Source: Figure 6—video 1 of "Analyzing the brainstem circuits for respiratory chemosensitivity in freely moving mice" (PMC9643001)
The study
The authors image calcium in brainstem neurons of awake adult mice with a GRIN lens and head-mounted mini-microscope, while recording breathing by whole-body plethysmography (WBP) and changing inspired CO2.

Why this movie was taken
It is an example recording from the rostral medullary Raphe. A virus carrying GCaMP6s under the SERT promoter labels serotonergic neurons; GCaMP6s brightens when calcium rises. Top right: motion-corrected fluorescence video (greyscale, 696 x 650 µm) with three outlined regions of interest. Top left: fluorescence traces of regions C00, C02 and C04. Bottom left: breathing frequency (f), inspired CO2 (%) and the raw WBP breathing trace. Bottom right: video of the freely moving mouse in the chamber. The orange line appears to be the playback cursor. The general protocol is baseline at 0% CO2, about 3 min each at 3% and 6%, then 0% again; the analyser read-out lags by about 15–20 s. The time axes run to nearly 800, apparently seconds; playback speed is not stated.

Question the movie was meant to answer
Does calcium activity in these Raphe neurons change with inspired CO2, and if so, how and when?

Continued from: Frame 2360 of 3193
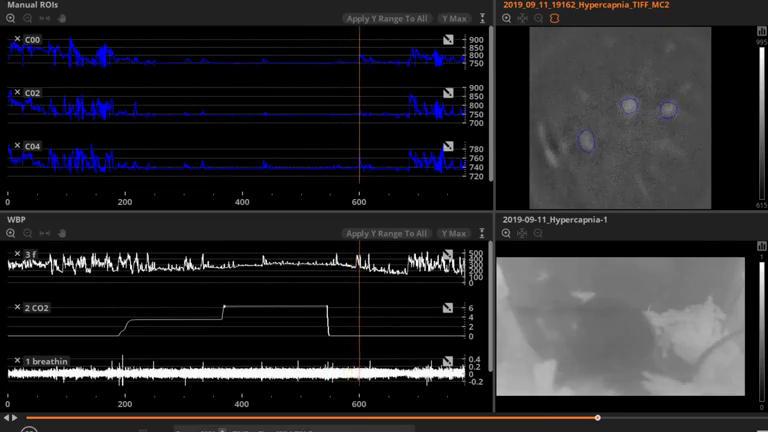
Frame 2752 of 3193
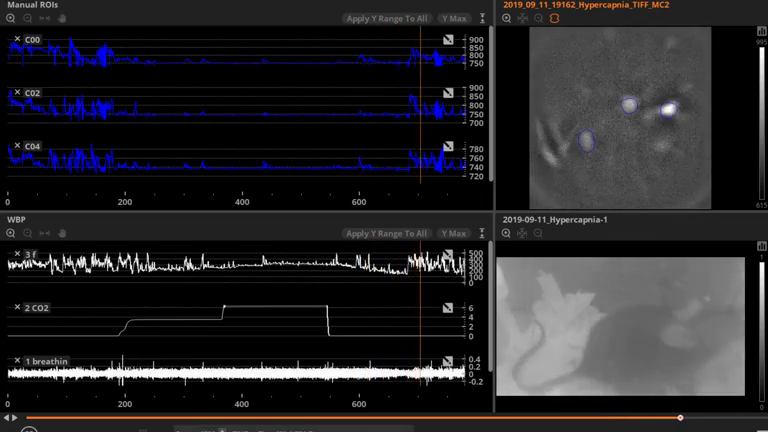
The Raphe serotonergic neurons lapse back into silence as the mouse rests, then recover strongly as soon as it rouses, on 0% CO2 throughout. The last burst peaks in the central cell near 604 s, flickers again near 617 s with a small movement and a jump in breathing frequency, and nears background by about 636 s, so it was a passing bout. To about 681 s the mouse barely moves and breathing frequency sinks to its lowest resting range, near 180 per minute, probably through fading CO2 drive plus deep rest, perhaps drowsiness.

Near 683 s the mouse turns, breathing frequency jumps and all three traces climb together, reaching levels close to baseline within about 5 s. The fluorescence video by now runs some 15 s behind the traces, so the somata appear to light up only near 697–705 s; that wait belongs to the playback, not to the cells. In this delayed view the rightmost and lower-left cells brighten a little before the central one. Arousal or motor input thus probably triggers the recovery, about 155 s after CO2 left, with neurons and breathing changing together. The near-baseline traces fit release from CO2-linked damping, but silence this long after the gas suggests that rest alone can also hold these cells down.

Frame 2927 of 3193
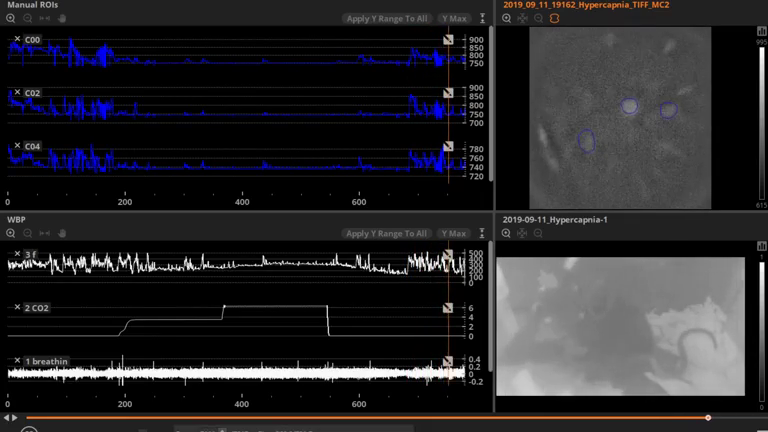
The Raphe serotonergic neurons stay active on 0% CO2 while the mouse keeps moving, in separate patterns and not continuously. In the traces C00 holds a raised plateau to about 725 s, while C02 has already fallen back near its floor by about 703 s and then pulses with C04 near 710 s and again near 722 s. Changing mixes of shared and cell-specific input probably explain this, as in baseline. The fluorescence video trails ever further behind, so its brightenings near 716 and 736 s appear to replay activity from roughly 10–30 s earlier.

The mouse reverses direction by about 715 s, then hunches, perhaps grooming, until about 742 s. The dense trace swings at 727–743 s, some dipping below the quiet floor, coincide with that hunching and resemble those near 160 s, so head movement adds displacement to them, although the C04 peak near 742 s is as large as any at baseline.

Large fluctuations now span about a minute, whereas bouts in CO2 lasted seconds, which fits release from CO2-linked damping. However, this activity also accompanies much longer wakeful movement and widely swinging breathing frequency. By about 748–751 s, as the mouse briefly slows, C02 and C04 are back at their floor and C00 is close to it, so the cells still follow behavioural state.

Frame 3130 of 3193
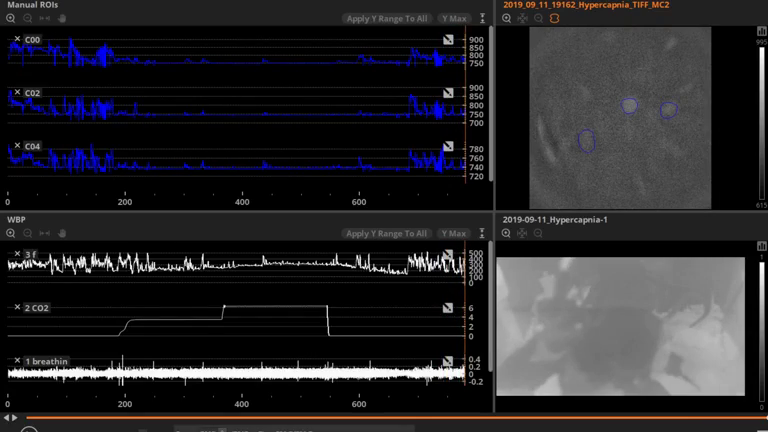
The Raphe serotonergic neurons end the record with small bouts that follow the mouse's movements, on 0% CO2. The traces lift modestly at about 754–760 s as the animal swings round and back, return to or near their floor from about 762 to 769 s while it stays still and breathing is slow and steady, and lift modestly again from about 771 s as it repositions and disturbs its nest and breathing frequency swings. All three stay well below the levels reached at 683–697 s, so activity on 0% CO2 comes in bouts and is not constant.

The fluorescence video tells an older story. It now lags by roughly 50 s, so the bright, slightly displaced central and rightmost somata seen near 778 s probably belong to the hunched bout that began near 727 s. The view then jumps straight to the end of the record, where the central cell glows faintly and the others are near background; that sudden dimming is not calcium clearing, and the held final view adds no new biology.

Overall, these neurons are least active during hypercapnia, with no sign of CO2 excitation. Weak responses to movement after gas arrival support a CO2 effect, but stillness before and after the gas also quiets them, so behavioural state remains a strong alternative in this single run.

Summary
Brainstem chemoreceptors and arousal circuits both act on breathing, and Raphe serotonergic neurons are known from other work to excite the breathing network. On 0% CO2, the three neurons fired partly shared, partly separate calcium bouts. Two of them sank to background and the third dimmed when the mouse was still at 62–68 s, and all rebounded from about 69 s as it began to move and breathing frequency swung widely. The gas probably arrived at 170–175 s. Calcium dropped near 180 s as the mouse paused for about 5 s, then stayed at about half its former level when movement resumed. One cell still fired a large transient near 217 s, and all three reached their floor as the mouse settled by about 255 s. During 3% and then 6% CO2 the cells stayed there, apart from brief, weak bursts when the mouse stirred (about 301, 331 and 434 s). Resting breathing frequency rose smoothly from about 250 per minute in 3% to about 330 in 6%. CO2 probably left at 525–530 s. The cells then gave a small central lift near 564 s and a passing burst near 600 s, and recovered strongly at about 683 s, together with movement and breathing. Patterned firing in bouts followed to the end.

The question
Partly answered. Calcium activity is lowest during raised CO2, and none of the three neurons shows CO2 excitation, although in rat raphe slices about half of serotonergic neurons are excited by strong acidosis (PMC9280690). The fall begins within about 10 s of probable gas arrival: the cells are bright at frame 743 and dim by frame 1135. Frames 1541–1737 show no added response to 6%, though a floor effect hides any further suppression. Frame 1359 shows arousal still recruiting the cells weakly in 3%. Strong recovery came about 155 s after CO2 left. The best evidence for a CO2 effect is the half-size response to similar movement at 187–222 s. Against it, the first drop coincides with a pause, one large transient escaped suppression, and stillness quiets these cells on 0% CO2 too. One run cannot separate gas from behavioural state. After about 665 s the fluorescence video falls progressively behind the traces, so the timing of recovery must be read from the traces.

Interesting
1. Movement bouts mostly evoke smaller calcium rises in CO2 than on 0%. CO2 may reduce the gain of arousal input, perhaps through inhibition. Confidence is low to moderate, because bouts differ and the 217 s transient is an exception. Displacement contributes, but in the study's GFP-only recording, from another mouse and region, trace disturbances are mainly small dips, not bursts like these. Test by matching movements across gases with head acceleration and a calcium-independent reference fluorophore, then blocking GABA-A receptors locally.

2. Breathing frequency stays raised and smooth at 6% while the neurons are nearly silent. Other chemoreceptors may drive breathing without sustained activity in these cells. Confidence is moderate for these three neurons and low for the Raphe as a whole, since low-rate spiking may escape GCaMP6s. Test with unit recording, plus silencing of these neurons during CO2 with tidal volume measured.

3. Strong recovery awaits movement long after CO2 leaves, as frequency sinks to its lowest resting range, near 180 per minute, yet smaller responses return within about 35–75 s of the gas leaving. This could reflect drowsiness, slow pH recovery or lasting inhibition. Confidence is high for the delay, low for its cause. Test with EEG/EMG and brain pH recording, gentle arousal at set delays, and air-only sham switches.

